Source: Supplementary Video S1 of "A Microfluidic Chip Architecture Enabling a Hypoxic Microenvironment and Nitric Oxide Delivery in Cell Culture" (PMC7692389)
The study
The authors grow human embryonic kidney cells (HEK-293) in a reservoir on a 30 µm gas-permeable PDMS membrane. Beneath it run two separate, interdigitated channels, one for an oxygen scavenger (sodium sulfite) and one for a light-activated nitric oxide donor (sodium nitroprusside, SNP). They test whether both gases can be controlled locally.

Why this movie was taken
It films one culture given both treatments. Scavenger is pumped in one channel for 2 h, with water in the other; SNP then replaces the water. Flow is 0.1 mL/h. Grey is phase contrast; red is Image-iT Hypoxia reagent (fluoresces at low oxygen); green is DAF-2 DA (nitric oxide probe). Channels are 100 µm wide, run roughly vertically, with gaps of 150 µm and, where the other channel's lines lie between, 650 µm. Images were taken about every 15 min at 100x. No clock or scale bar is visible in the two frames checked; it is unsure at which pumping stage the movie starts.

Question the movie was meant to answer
Do the red and green signals change during pumping, and if so when and where relative to the channels?

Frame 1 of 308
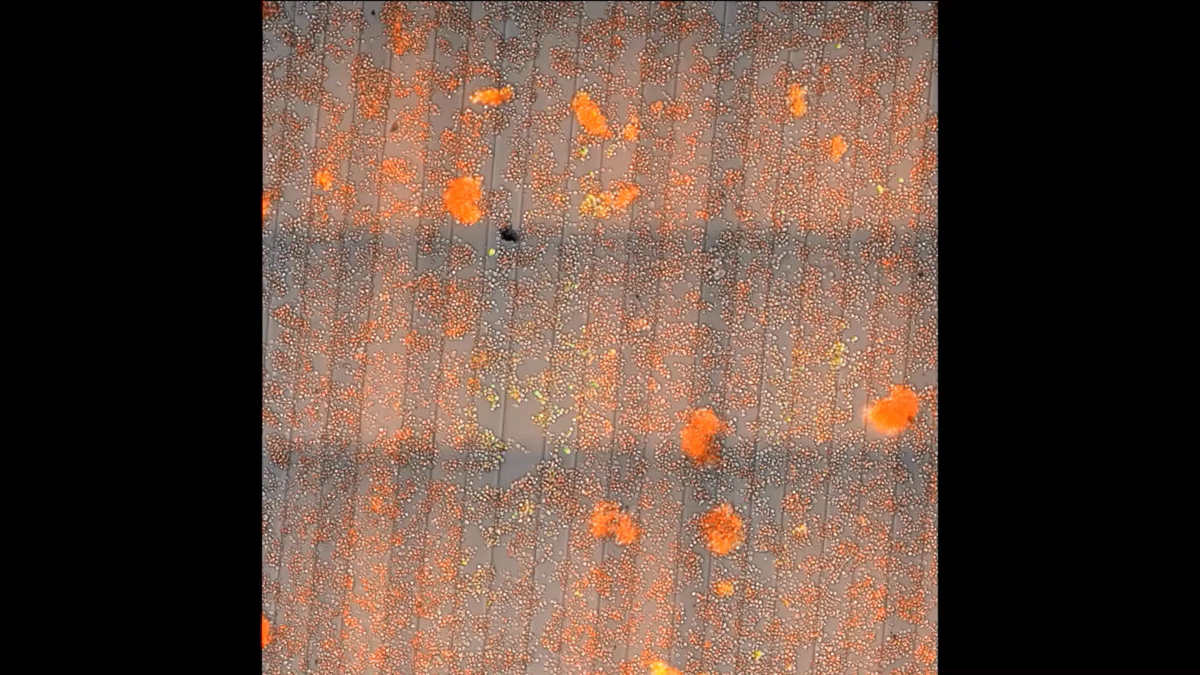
Human embryonic kidney cells are sitting on a thin PDMS membrane that lets gases cross between them and the channels below. The cells continually respire oxygen, which is replenished from the medium above and through the membrane. Sulfite in one channel set should consume oxygen and draw it out of the cells overhead, while illuminated SNP in the other should release nitric oxide (NO) that diffuses up. The hypoxia reagent brightens as oxygen falls and is reversible in other work; DAF-2 is converted to a lasting fluorescent product by oxidised NO species, so it records accumulated exposure.

The cells now form a patchy layer of mostly rounded cells, suggesting weak spreading or recent seeding. Hypoxia signal is already widespread and strongest in dense clumps, where respiration probably outpaces oxygen diffusion, although stacked cells also add up dye. Broad, diffuse bands of stronger signal run along the channel direction, hinting at scavenging, but uneven cell density and tile shading prevent a firm reading. DAF-2 signal is confined to scattered cells, notably around the bare patch; this could be background or stressed cells, and does not follow the channels. The pumping stage is therefore unresolved, and this frame serves as the reference.

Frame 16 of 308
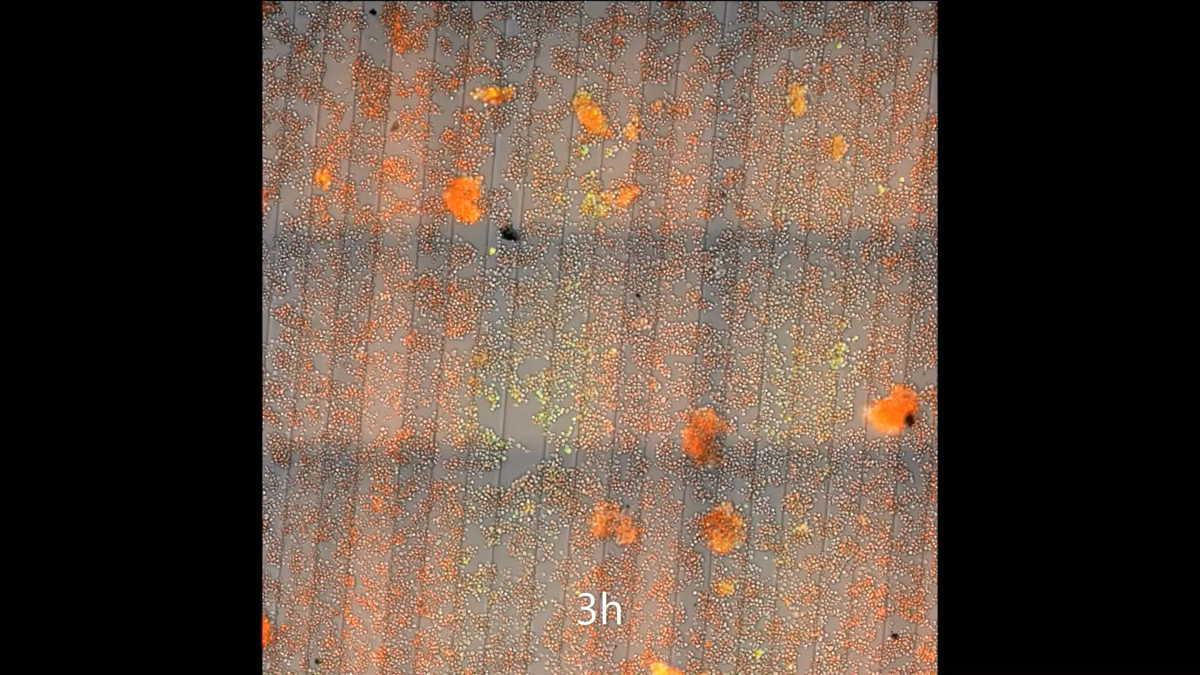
The cells lose about a fifth of their hypoxia signal in this second image, probably about 15 min after the first, while DAF-2 product rises in a limited set of cells. Cell-free membrane shares most of the hypoxia loss, which spans the culture, so dye clearance, bleaching or display scaling could explain it as well as partial reoxygenation. The largest clumps stay strongest, where respiration probably still limits oxygen.

The product that oxidised NO species make from DAF-2 gains little on average: about 5% in two broad strips along the channel direction, while it slips by about 10% between them. Individual cells around the bare patch and in the second strip brighten most, and several smaller clumps gain DAF-2 signal relative to their hypoxia signal. That pattern would fit NO diffusing up from SNP lines, though initially brighter cells and stress-related oxidation could also contribute. Most cells stay rounded and in place, so cell rearrangement is unlikely to explain the change. A 3 h label has appeared, but its zero relative to pumping is unknown, so the switch to SNP cannot be timed.

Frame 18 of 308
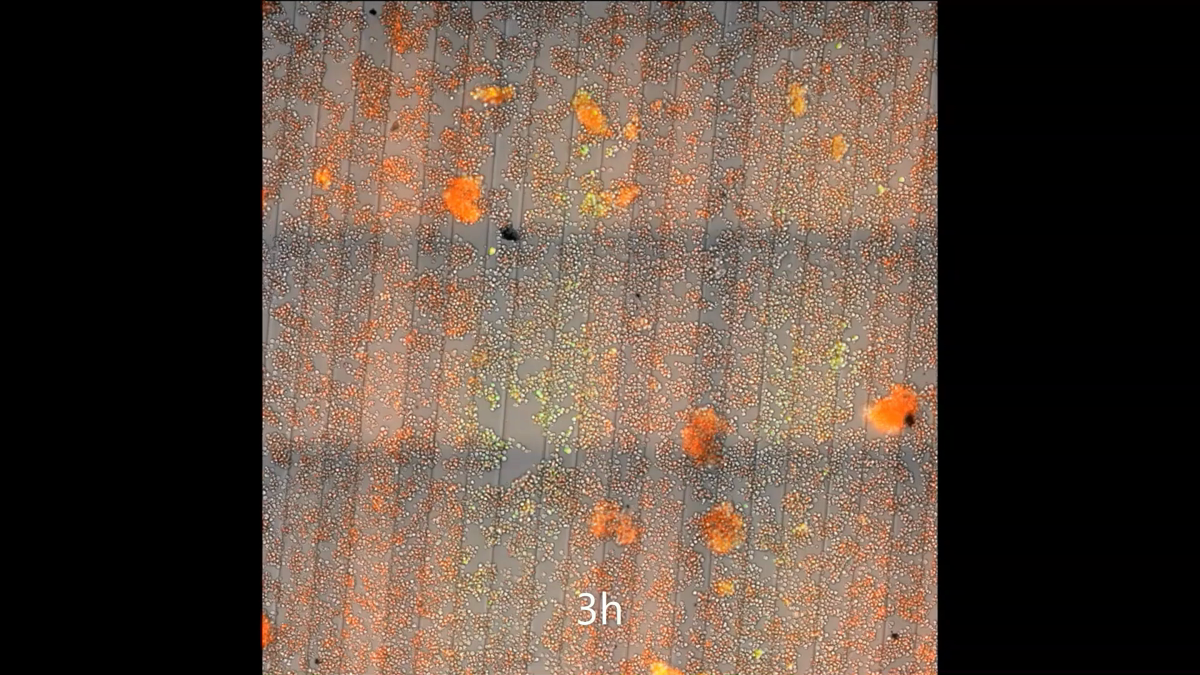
The cells show no resolvable change in either reporter: the same cells carry DAF-2 product around the bare patch and in the second strip, the clumps keep their hypoxia signal, and every cell holds its position. The movie's clock still reads 3 h, so this is probably the same acquisition held on screen. It therefore cannot show that NO release has stopped or that oxygen has reached a steady level.

The still pattern does sharpen one point. Cells between the two DAF-2 strips have little DAF-2 product, but many carry hypoxia signal, so NO exposure and low oxygen may be partly separated across the culture. A scavenger line between two SNP lines could produce this, but so could uneven dye loading or cell density, and the channel contents cannot be identified here.

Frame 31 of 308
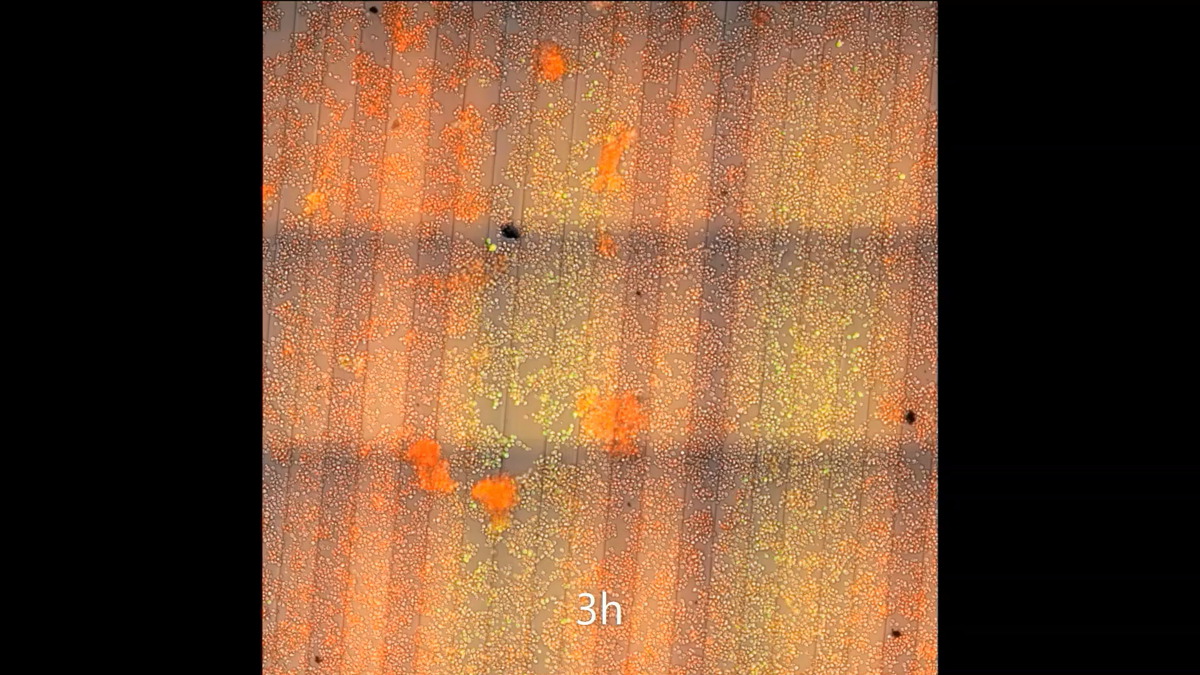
The culture's two reporter signals more than double in this new image, but the cells do not stand out further from the membrane between them: cell-free areas gain as much of both signals as their neighbours. Most of the rise therefore cannot be read as hypoxia or NO product inside cells; dye in the medium, fluorescence from channels and membrane, or display scaling is more likely. NO delivery may add to it, because the DAF-2 rise is somewhat larger over two wide strips running with the channels (about 2.4-fold) than between them (about 2.1-fold). Hypoxia signal roughly doubles inside the strips as well as beside them, so it does not single out scavenger lines.

The adherent layer fills several gaps, though the bare patch persists with the same cells on its rim. The large clumps have relocated or been replaced in this single image step, probably about 15 min. That is far too fast for division, so cells and loose aggregates probably settled or were carried by fluid, a disturbance that could also have redistributed dye. Clump signal therefore reports little about the membrane beneath.

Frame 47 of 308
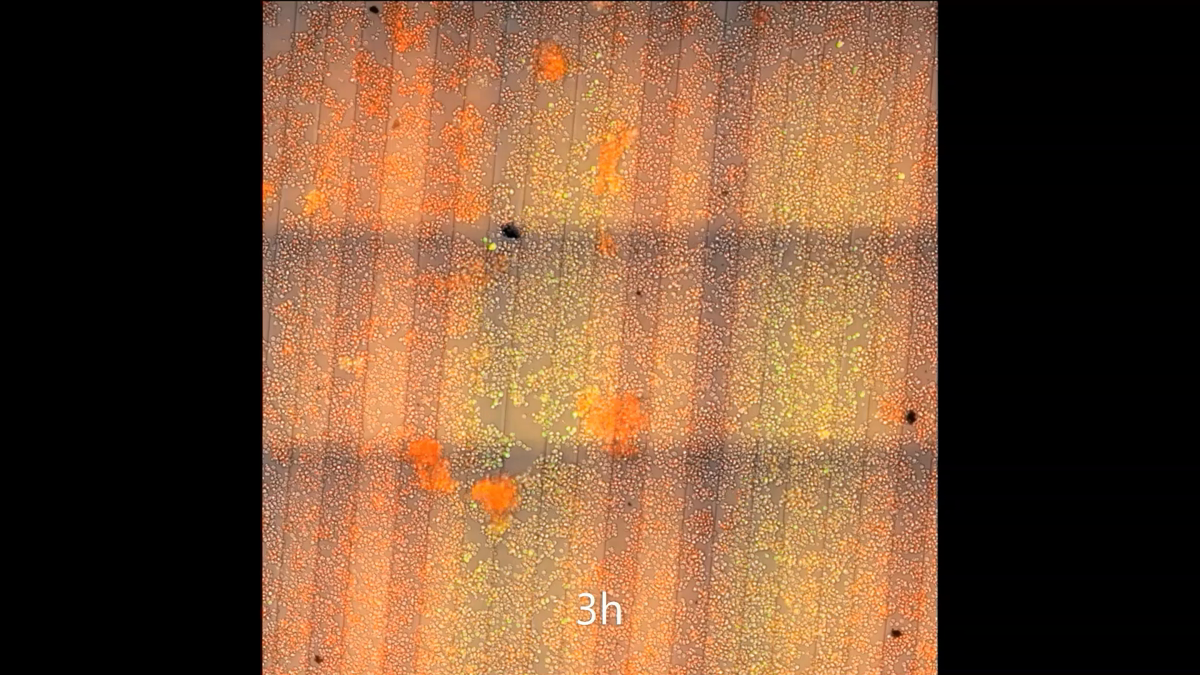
The cells show no resolvable response, and this time that is informative, because a new image has replaced the previous one. Over probably about 15 min, mean hypoxia signal and DAF-2 product change by no more than about 2% in the strips and beside them, and individual cells keep their places. Oxygen therefore did not visibly shift, and DAF-2 product was neither gained nor lost on balance. Because that product is lasting, a flat signal suggests little new oxidised-NO product reached the cells in this time, unless leakage or display scaling balanced it. The layer closes a few more gaps, while the bare patch keeps its rim of cells.

The still pattern helps separate the two reporters. DAF-2 product fades gradually among cells across several channel walls, as expected if NO spreads sideways through membrane and medium. The brightest hypoxia-coloured bands instead end sharply at wall lines and include cell-free membrane, so part of that light probably comes from the channels or dye outside cells. Differences between cells at matched density would be a better guide to local oxygen.

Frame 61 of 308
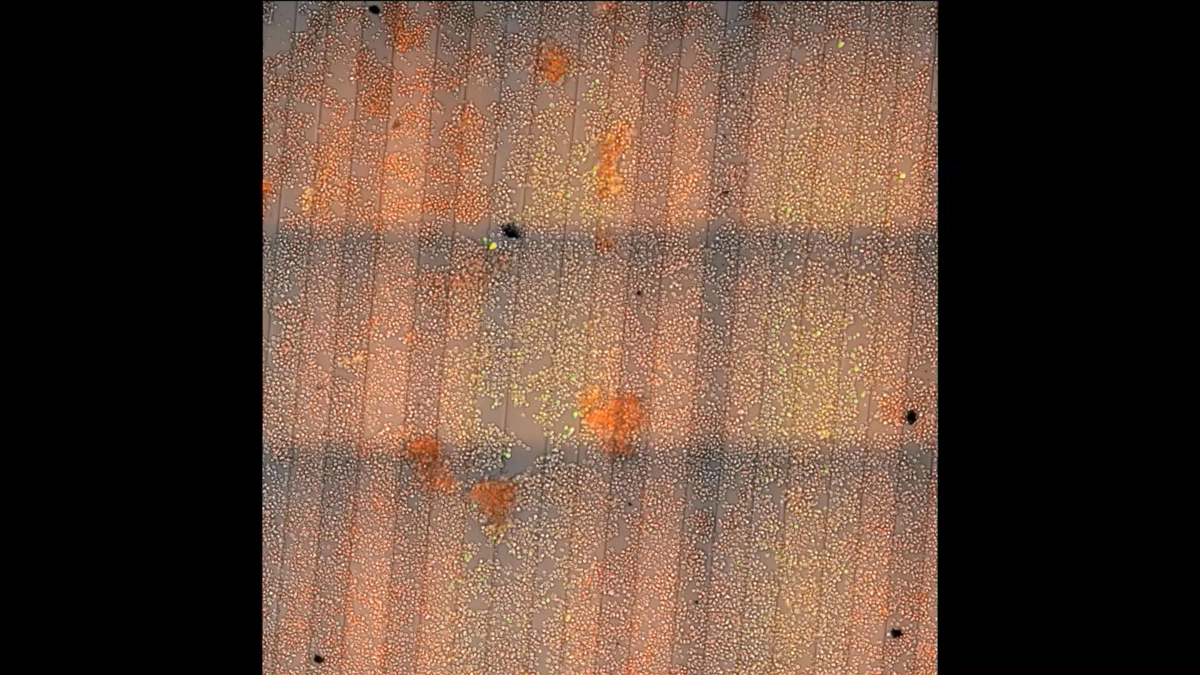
Both reporters are now weaker in the same cells, but this is probably not the culture recovering. Reversal of hypoxia could dim its reagent as oxygen returns, whereas the DAF-2 product is lasting and should not fall just because NO release stops. Here hypoxia signal drops by almost 40% and DAF-2 product by about half in one image step, and cell-free membrane loses as much as the cells, while clumps and the bare patch hold their places. A fall in diffuse light, from cleared dye, bleaching or rescaled display, would do this without any change inside the cells. The 3 h label has gone with the change, after four successive images, so this is probably the next 15 min time point.

The loss is much the same in proportion within the two strips and beside them, so it does not follow the channels. A few isolated cells, such as those beside the dark debris, stay bright in DAF-2; they may be stressed cells with NO-independent signal, or simply saturated. The layer closes further gaps. Faint hypoxia bands persist, and clumps remain brightest.

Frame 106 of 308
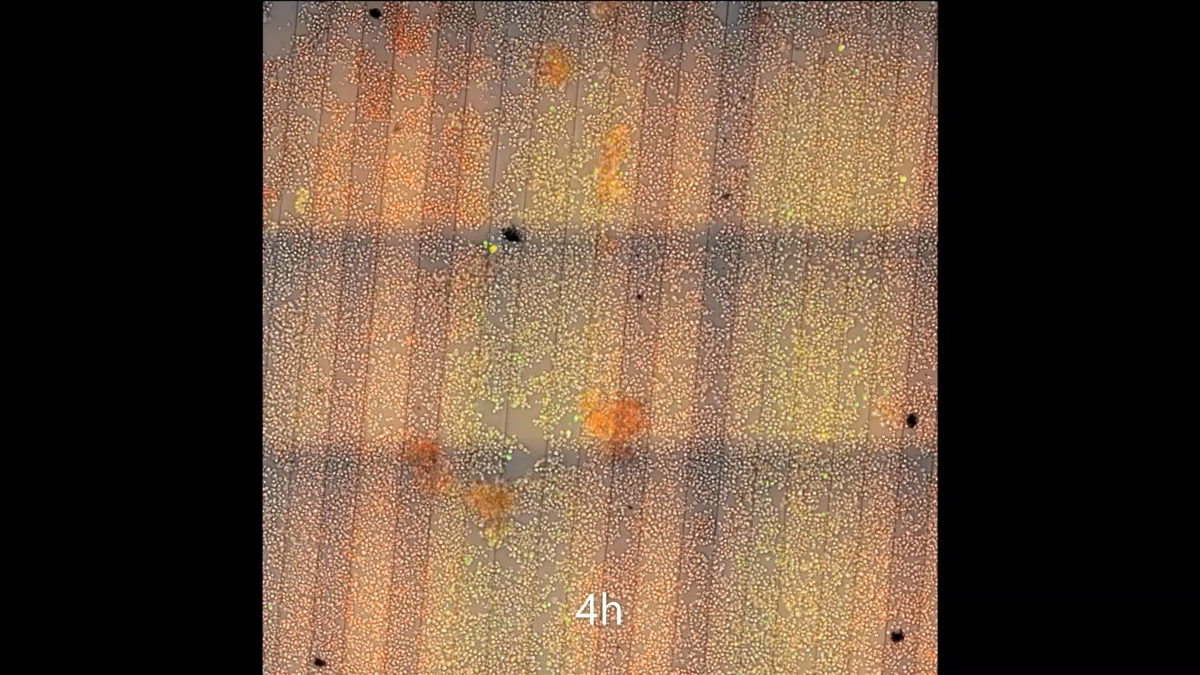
The cells gain DAF-2 product while their hypoxia signal stays level. Over three new images DAF-2 product rises by about a third in both strips but only about a fifth in the zones beside them, as NO delivery from lines beneath the strips would predict. Hypoxia signal changes by only a few percent in strips, flanks and the clump beside the bare patch, so there is no sign that oxygen returned. NO reversibly inhibits cytochrome oxidase (PMC13193268) and could spare oxygen by slowing respiration, but at this stage the reporter shows no such relief.

Most of the DAF-2 gain comes in one step, between two images, and cell-free membrane shares it, so dye outside cells or display scaling probably exaggerates it. The regional bias is harder to explain by a uniform change of display: the strips gain most, while bands beside and between them remain hypoxia-weighted. Cells stay in place, so they have not moved into or out of the strips. The label now reads 4 h.

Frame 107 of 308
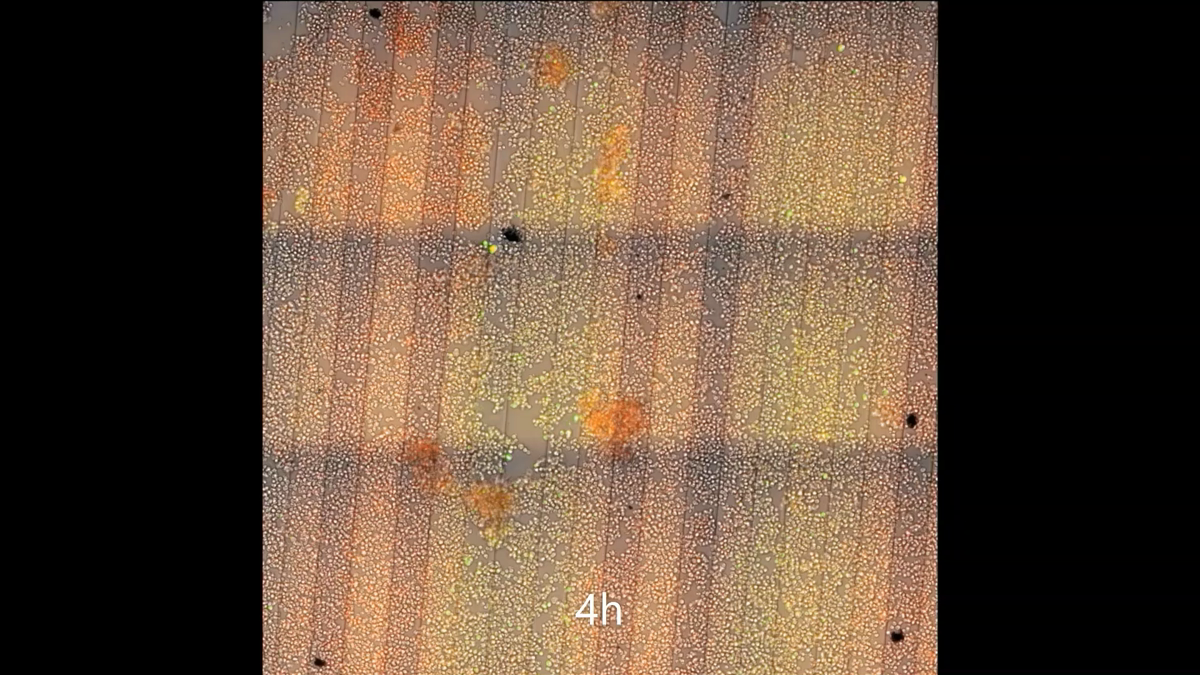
The culture shows no resolvable response over this single-frame step: the same cells carry DAF-2 product in both strips, hypoxia signal is unchanged in the clumps and bands, and no cell visibly moves. With the label still at 4 h, this is probably the same acquisition held on screen, so it cannot show whether NO exposure or oxygen has levelled off.

The still pattern does help in judging the strips. Cells in the dark crossing bands lose both signals together, which points to tile shading rather than local gas levels. Both DAF-2 strips resume beyond these bands, in line with the channels, as a channel-fed NO source would predict. One strip, however, lies between shaded tile edges that could sharpen its borders. The DAF-2-to-hypoxia balance among neighbouring cells is therefore safer evidence than brightness alone, and it still differs between the strips and their flanks.

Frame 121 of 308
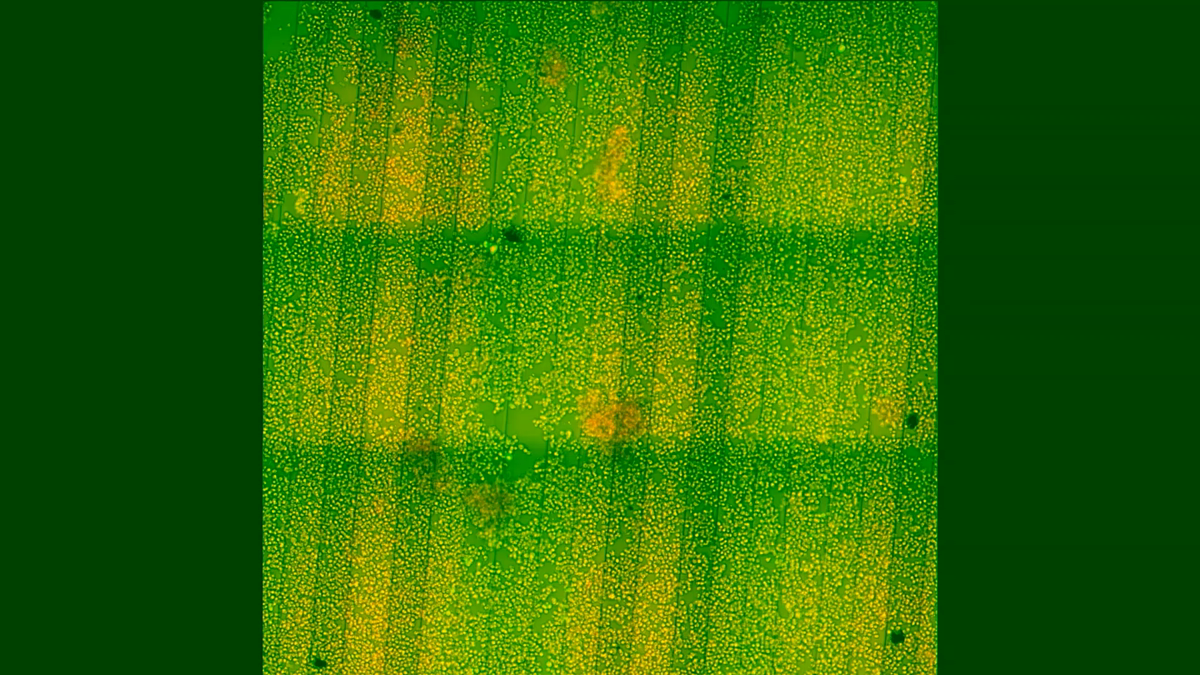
The culture cannot be said to have taken up a flood of NO here, although the DAF-2 channel rises everywhere at once. Cells, bare membrane and shaded tile bands all share the rise, and so does the empty margin outside the culture, where there is no dye to oxidise. The grey phase contrast nearly vanishes in the same frame. A fault in combining the channels is therefore the likely cause, and any real change in NO is hidden beneath it. The two DAF-2 strips look washed out, but they still carry more DAF-2 signal than the zones beside them, so the regional pattern persists under the offset.

The cells stay in place, and hypoxia signal still marks the same bands and the clump beside the bare patch. Its contrast is stretched across the whole culture, so brighter bands and clumps here are not evidence of falling oxygen. The 4 h label is gone and cell details have shifted slightly from the preceding frame, so this is probably a new image shown with faulty scaling.

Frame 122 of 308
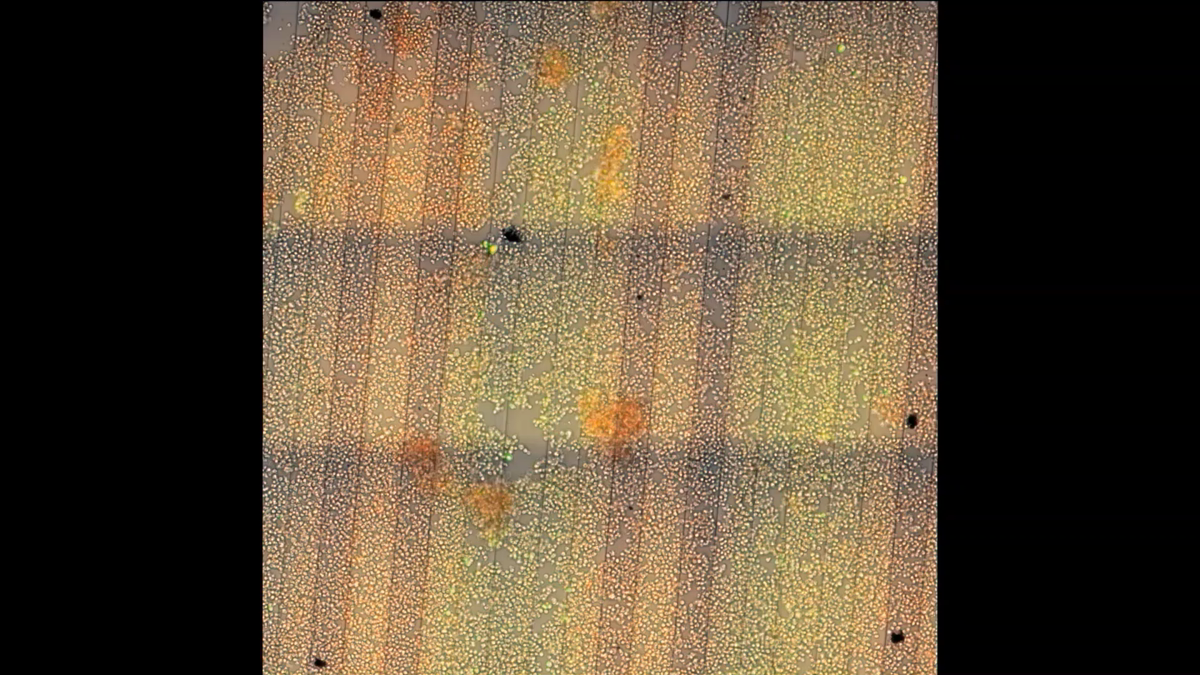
The culture did not lose NO product in this single frame step. The DAF-2 product is lasting, so cells could not shed it everywhere at once, and the empty margin outside the culture falls back to black together with the cells. Cell details match the preceding frame almost exactly, so this is the same image shown with normal scaling, and the flood was a display fault that says nothing about NO release.

With the offset gone, this image can be compared with the last normal one. DAF-2 product is about a fifth higher in strips and flanks alike, while hypoxia signal is slightly lower. A gain that even does not point to a channel-fed source; general oxidation of dye, slow spread of NO or a scaling change could give it. The regional pattern returns unchanged: cells around the bare patch and in the second strip carry relatively more DAF-2 product, while flanking cells and most large clumps remain hypoxia-weighted. Cell-free membrane in the flanks shares some of the hypoxia tint, so part of it may not be cellular. Without identified channels, neither onset nor source can be assigned.

